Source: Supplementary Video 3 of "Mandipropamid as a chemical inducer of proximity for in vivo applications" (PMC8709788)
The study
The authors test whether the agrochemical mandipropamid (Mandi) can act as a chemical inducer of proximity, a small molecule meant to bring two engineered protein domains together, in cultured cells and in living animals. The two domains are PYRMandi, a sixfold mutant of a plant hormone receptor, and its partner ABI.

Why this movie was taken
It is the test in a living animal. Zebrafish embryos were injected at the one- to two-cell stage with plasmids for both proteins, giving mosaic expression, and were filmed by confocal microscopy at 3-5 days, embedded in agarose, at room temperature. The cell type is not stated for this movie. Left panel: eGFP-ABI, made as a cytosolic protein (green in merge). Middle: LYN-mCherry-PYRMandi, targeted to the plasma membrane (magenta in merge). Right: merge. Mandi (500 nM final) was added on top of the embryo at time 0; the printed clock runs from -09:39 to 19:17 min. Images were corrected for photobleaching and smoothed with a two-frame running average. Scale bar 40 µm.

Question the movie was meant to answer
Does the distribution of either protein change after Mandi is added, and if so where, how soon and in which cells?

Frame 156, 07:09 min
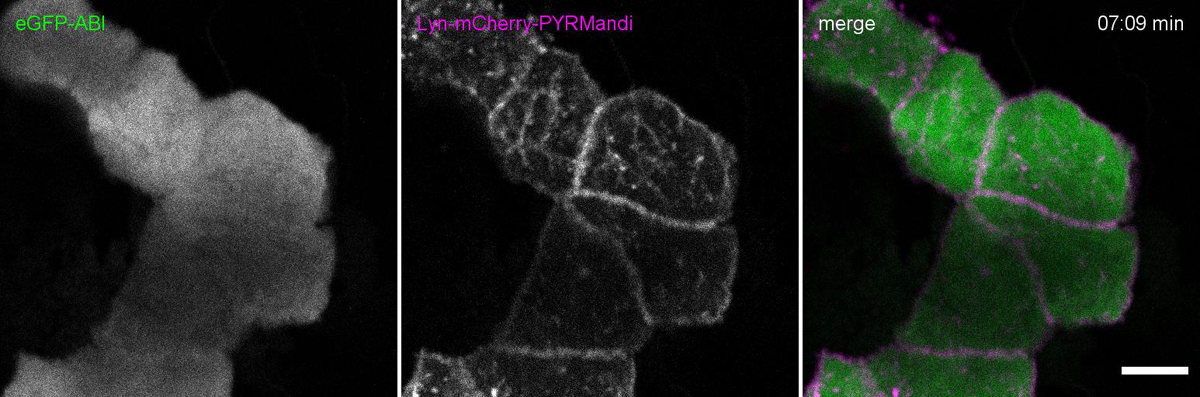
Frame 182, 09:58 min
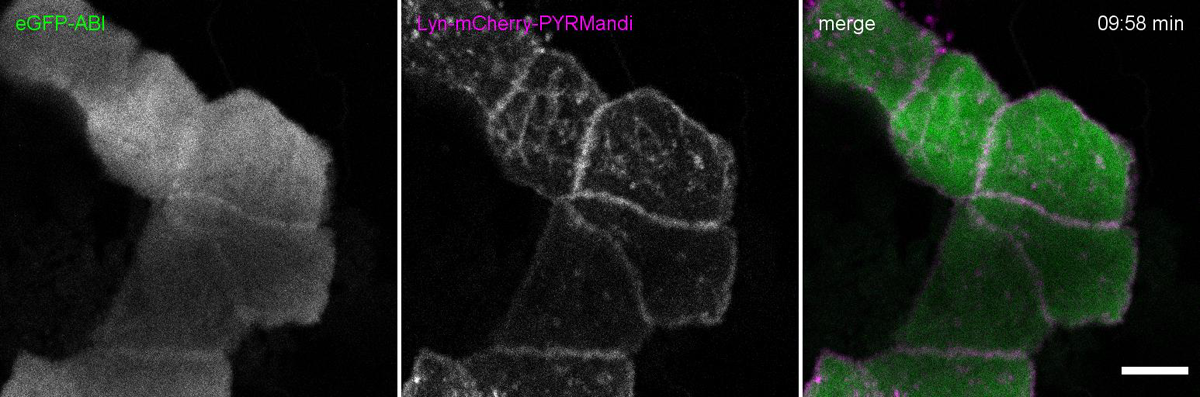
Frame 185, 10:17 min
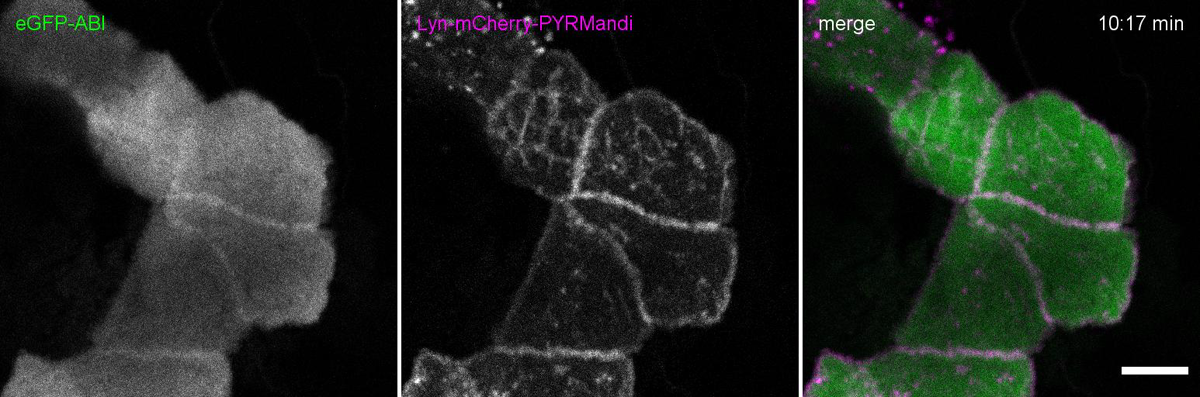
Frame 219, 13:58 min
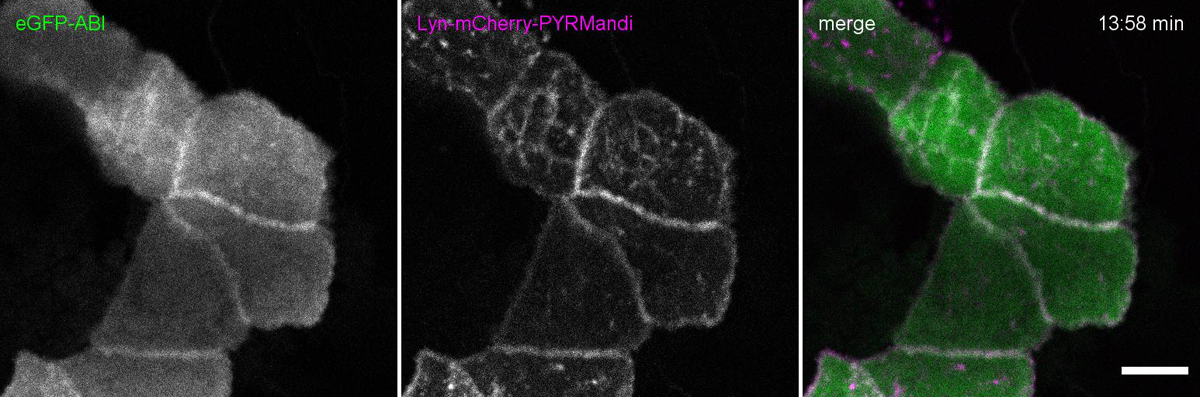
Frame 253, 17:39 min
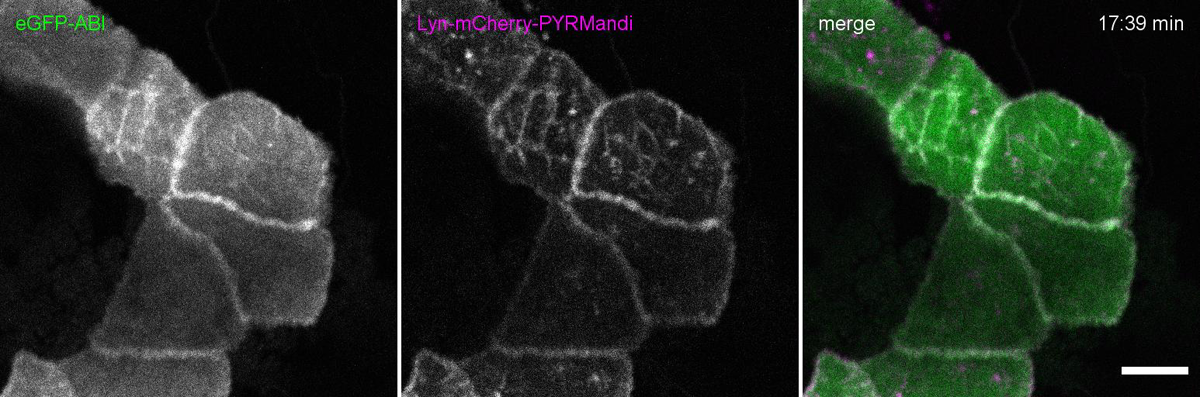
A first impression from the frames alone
ABI capture rises almost linearly after a lag of about 6 minutes, like permeation followed by receptor titration. The border excesses in my notes (about 7% at 07:09, 25% at 09:58, 60% at 14 min, 105-110% at 19 min) give a climb of roughly 6-9% per minute that does not slow on this border. A first-order approach to equilibrium at constant drug should be fastest first and then bend over. A lag followed by a near-constant rate is the known shape of permeation through a layer. It would also arise if abundant tight-binding receptor captures nearly every Mandi molecule that enters, so that bound ABI counts drug influx. This goes beyond 'slow entry': the cells may act as an integrating sink. Two smaller borders may already be levelling off, which could mean local site limits. The mechanism is inference.

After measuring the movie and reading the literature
Drug reaches fish fin cells slowly, after lag
In one zebrafish fin, the green protein starts gathering at most measured cell borders 6 to 7 minutes after the drug is added, speeds up, and then climbs at a nearly steady rate with no plateau by 19 minutes; part of the steepest jump is a refocus of the microscope, and slow drug arrival is the likeliest but untested cause.

The cause of the steady climb is untested: this is one movie of one fish, with dose, agarose thickness and receptor level all fixed, and my simplest diffusion model failed on shape.

What is seen is this. After Mandi is added over the embedded fish, cytosolic ABI gathers at fin-cell membranes that carry the receptor. All 6 of 6 measured sites rise, and 5 of 6 start at 6.3-7.2 min; one edge starts at 11.7 min. On the main border the green excess is 1.6% at 5 min, 8% at 7 and 126% at 18.8 min. The lag is therefore real.

The shape needs correcting. At about 9.5-10.4 min the microscope was refocused: mCherry contrast jumps 1.45-1.96 times on three of four borders, and green jumps with it. Part of the steepest rise is optical. After division by mCherry there is a slow foot, an acceleration, then a rate after 10.5 min that bends down in 0 of 6 sites and is straight within error in 5. Unnormalised, the main border does bend slightly, so 'nearly linear' is as far as the data go. A sharp lag followed by a line loses to a soft onset on 4 of 4 borders. The reported levelling of small borders is not confirmed.

The likeliest reason is that drug arrival, rather than binding, sets the pace. In COS-7 cells the receptor reaches 75% in about 10 s at 500 nM and about 90 s at 50 nM, and a 10 nM movie saturates with a time constant near 28 s. If fin cells bind alike, an assumption, they met far less than 500 nM for most of the movie. Against my simple version, diffusion through a still 1-2 mm layer gives the right scale but too little foot, and predicts late bending that is not seen.

That missing bend leaves room for the reader's titration idea, as does the lag-then-linear ABA curve in COS-7. But the 10 nM and 50 nM Mandi curves bend smoothly, and a rising drug level with filling sites fits about as well as a line on A, C and D. Slope rises with receptor signal, opposite to titration, but in four borders confounded by depth. A sink is neither needed nor excluded.

The paper shows this field before and after (Fig. 3b) and says 'within minutes', with no fish curve found. The nearest other work, PMC11851429, finds uncaged Mandi acts within minutes in medaka. What is left as new is a modest timing detail.

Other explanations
1. Receptor titration (cells as sink; first reader), itself a form of delivery limit. For: a constant late rate in 5 of 6 sites, 0 of 6 bending, is what it predicts and what my simple diffusion model fails; ABA in COS-7, with presumed slow entry, is lag-then-linear (Supp. Fig. 4a). Against: 10 nM Mandi in 1 measured COS-7 cell saturates smoothly (RSS 0.021 v 0.221 for a line), as does the 50 nM mean, though expression may differ. Absolute green slope follows pre-drug receptor signal (r 0.80, n = 4), where titration predicts weak dependence; but depth brightens both colours and n is 4, so nearly uninformative. About 25% as a material contributor.
2. Middle of an S-curve: drug rising while sites fill looks straight near its inflection. For: ramp2 ties with soft-onset linear (A -314 v -317, C -285 v -282). Against: no late bend in g/m. Not excluded; it means linearity alone does not show a sink.
3. Focus makes the rise. Accounts for part of the jump at 9.5-10.4 min; rejected for the whole, since g/m rises in 6 of 6 sites after 10.5 min without that step.
4. Slow binding at constant drug from a sharp onset. Disfavoured: delayed exponential hits the allowed amplitude limit with tau about 170 min on A and loses on 4 of 4 borders. A much slower receptor in fin cells is untested. 5%.
5. Bleaching correction or mCherry loss inflates late g/m. A: mCherry excess falls 107 to 78, green excess still rises 34 to 96; may hide a slight bend.

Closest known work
Nearest: PMC11851429 (opened passages). Same constructs in agarose-embedded medaka embryos; bath Mandi 5 uM pictured at 90 min, uncaged Mandi acts within minutes in tissue. Differs: medaka, dose, no curve shape in the text; its supplement time courses were not available to me. Left as new here: onset, soft foot and steady late rate in one zebrafish fin.
PMC8709788 (opened, source): same movie; ABA in COS-7 already shows lag-then-linear with slow entry presumed. Differs: cell culture, other ligand.
PMC3716799 (opened passages): dye enters medaka eggs in a fast then an hours-long phase, with membranes as barrier. Differs: no receptor.
PMC10282064 (opened passages): ligand depletion changes real-time binding curves. Same idea as titration; differs: surface tracers in closed dishes.
PMC5124745, PMC6377609 (search result only, not opened): internal drug exposure of zebrafish larvae; whole-larva assays.

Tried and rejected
Raw green excess as kinetic readout: confounded by refocus and drift. Fits compared: sharp lag-linear, delayed exponential, power, two-step, logistic, slab time-lag, soft-linear; on B the logistic is best (AIC -308 v -297), so soft-linear is not best everywhere. Half-space diffusion with COS-7 rate: right scale, wrong shape. Apical v lateral onset: 5.7 and 7.8 v 4.5-6.4 min, no consistent lead. Right upper apical ridges reach only 0.50 against 0.95-1.2 elsewhere, so the common curve does not hold at every site. Slope v receptor: n = 4, confounded by depth. Video 1 trace: mask picked from its last frames, late jump not trusted.

